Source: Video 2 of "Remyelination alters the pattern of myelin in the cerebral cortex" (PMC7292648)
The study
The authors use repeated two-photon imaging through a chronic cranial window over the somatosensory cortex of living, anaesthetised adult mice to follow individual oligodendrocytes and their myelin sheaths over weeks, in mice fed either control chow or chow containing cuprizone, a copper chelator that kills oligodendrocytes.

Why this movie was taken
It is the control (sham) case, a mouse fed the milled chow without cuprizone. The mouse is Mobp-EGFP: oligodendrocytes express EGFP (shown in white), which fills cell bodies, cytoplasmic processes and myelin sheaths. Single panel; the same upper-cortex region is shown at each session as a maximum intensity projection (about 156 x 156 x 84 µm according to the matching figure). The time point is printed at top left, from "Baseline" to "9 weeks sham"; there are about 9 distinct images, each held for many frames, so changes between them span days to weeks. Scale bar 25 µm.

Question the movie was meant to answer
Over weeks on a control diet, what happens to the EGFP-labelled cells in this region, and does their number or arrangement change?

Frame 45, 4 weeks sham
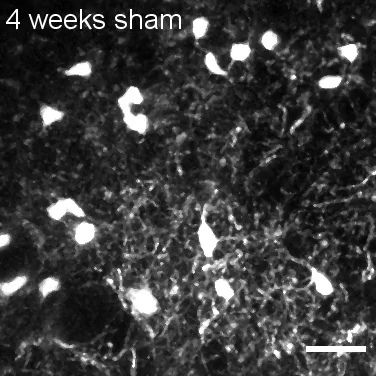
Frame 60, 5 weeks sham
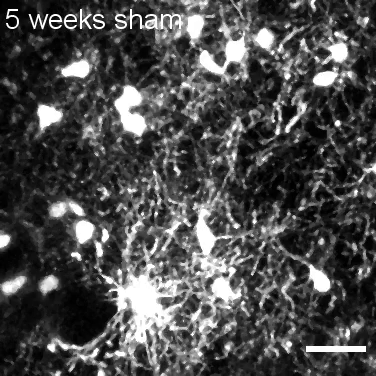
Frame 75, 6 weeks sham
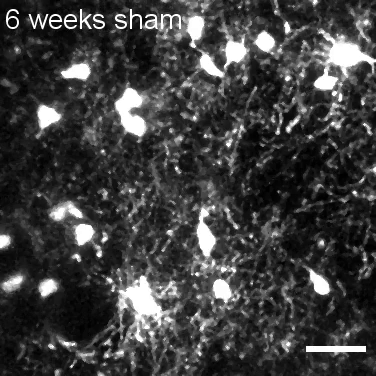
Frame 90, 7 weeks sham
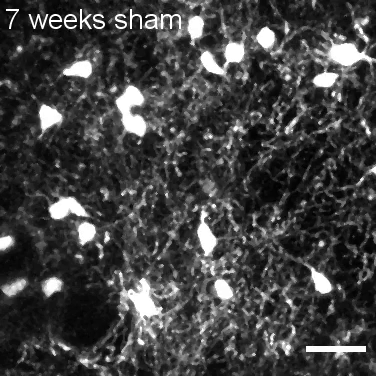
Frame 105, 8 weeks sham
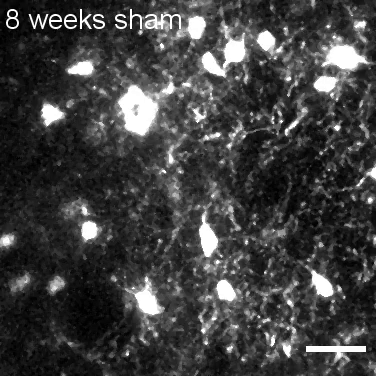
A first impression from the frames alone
A new oligodendrocyte shows its soma first, peaks in arbor about a week later, then loses visible processes over 3-4 weeks while the soma stays. Seen: only strand fragments at 3 weeks, a blurred soma with short projections at 4, a dense radial arbor at 5, a reduced arbor at 6 and 7, and a compact soma with few processes at 8 and 9. Earlier notes counted about eleven processes 12 µm out at 7 weeks and about four at 8. Known: the premyelinating stage in other work lasts about two days, so an EGFP-rich arbor visible for at least two weeks outlasts it. Inference: this is a slow post-differentiation phase, either pruning of surplus processes or draining of cytoplasm from processes whose sheaths remain. The 8-9 week sessions are dim overall, but this loss looks larger than in the mesh away from the gap.

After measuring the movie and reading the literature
New myelin-making cells glow brightly, then settle
A newly made oligodendrocyte in a healthy mouse brain shows up as a cell body, is surrounded by bright branches one to two weeks later, and then becomes compact over three to four weeks; in a related movie most of the myelin strands traced around such cells could still be found, dimmer, weeks later.

The event is real, in one target cell. A new oligodendrocyte appears beside the dark gap: soma with stubs at week 4, dense arbor at week 5, thinner at weeks 6-7, compact at 8-9. Its bright area goes 409, 1184, 691, 482, 363, 316 pixels while a stable neighbour stays at 342-402. Normalised within each frame, its halo peaks at weeks 5-6 and falls, with a partial rebound at week 9. Imaging adds drama: week 5 is rendered bright and week 8 is poor, and process counts then sink into the mesh.

It is also ordinary. Three other sham cells become less bright in area after appearing, two with an arbor peak and one without. In video 1, 8 of 8 new cells shrink; six that appeared within ten days end at 55-113 µm² while the one stable cell compared stays at 88-116. At three weeks, two just-appeared cells measure 377 and 553 µm² against 91-169 for six older ones in the same frame. Cell age, not gain alone, sets the look.

Pruning or draining? For the target this is untested: the mesh is too dense. In video 1, one cuprizone mouse, sheath templates persist above null and pre-cell level in 4 of 5 cells, but A, C and D keep only about three quarters, two thirds and half of the signal above the pre-cell floor, G had only two weeks, and cell E lost its match. A second measure also falls in three of four cells. So most sheaths probably remain, dimmer, and some loss is compatible. I infer, at about 70%, that fading EGFP in processes and sheaths is the main cause. Loss of cytoplasm and lower promoter output cannot be separated, and pruning close to the soma was not tested.

The source paper describes an initial refinement with some sheath and process loss, mostly in the first four days, and total sheath length that rises and levels off by two weeks. It traces sheaths from first appearance, so the bright arbor is not a long premyelinating stage. PMC8072161 already quantified the soma part: about 1.7 times stable size at one week, equal by four, in control mice too. What may be left as new is arbor dimming with age, which I did not find measured in the passages read. 'Soma first' has support from two other cells only, and partial slab inclusion at week 4 cannot be excluded without z-stacks.

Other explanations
1. Pruning of processes and sheaths as main cause, about 20%. For: the paper shows pruning (about 3 sheaths, about 230 µm of process per control cell in 14 days); 1 of 5 cells lost its match and D kept about half. Process pruning near the soma was not separately tested. Against: total sheath length rises to about 1.2x and changes mostly in days 0-4; 4 of 5 templates persist.
2. Gain, focus or display only, about 10%. For: week 5 rendered bright, weeks 8-9 poor, stable cell also dips at week 8, ring recovers at week 9. Against: stable cell's area unchanged; young and old cells differ in one frame.
3. Soma only partly in the slab at week 4, about 25% for the 'soma first' element alone. A faint soma-sized patch before the arbor was clear in only 2 other cells (video 1 cell C; top sham cell); automatic search was contaminated or negative in D, E, F, G, H.
4. Prolonged premyelinating stage: unlikely, since the paper traces sheaths on the day of first EGFP appearance.

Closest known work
Nearest: PMC8072161 (opened by passages). Same: new cortical oligodendrocyte somata are large and shrink over weeks, 1.7, 1.4, 1.3 and 1.0 fold of stable cells at 1, 2, 3, 4 weeks in control mice, likewise after cuprizone. Differs: soma volume only; arbor or sheath brightness by age not reported in the passages read. Left as new: only that arbor dimming, at most.
PMC7292648 (source, opened): pruning and sheath length to 14 days.
PMC7525521 (opened by passages): new cortical sheaths reach final length rapidly and look thinner by EM; no EGFP dimming in passages seen.
PMC11820958 (opened by passages): segmentation; no age-brightness statement seen.
PMC8346564 (search terms gave no match; not read).

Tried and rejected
Crossing counts as process number: within mesh background at weeks 8-9. Sheath persistence for the target in the main movie: mesh matches nearly as well before the cell appeared. Soma areas at the earliest bright sessions merge with processes (A, B), so 'bright area' is reported and not soma volume. Automatic search for faint precursor somata: usable only for cell C and the top sham cell. Ring brightness as an age marker: not clean at 3 weeks. No new-cell measurement was made in video 3; it was judged by eye.

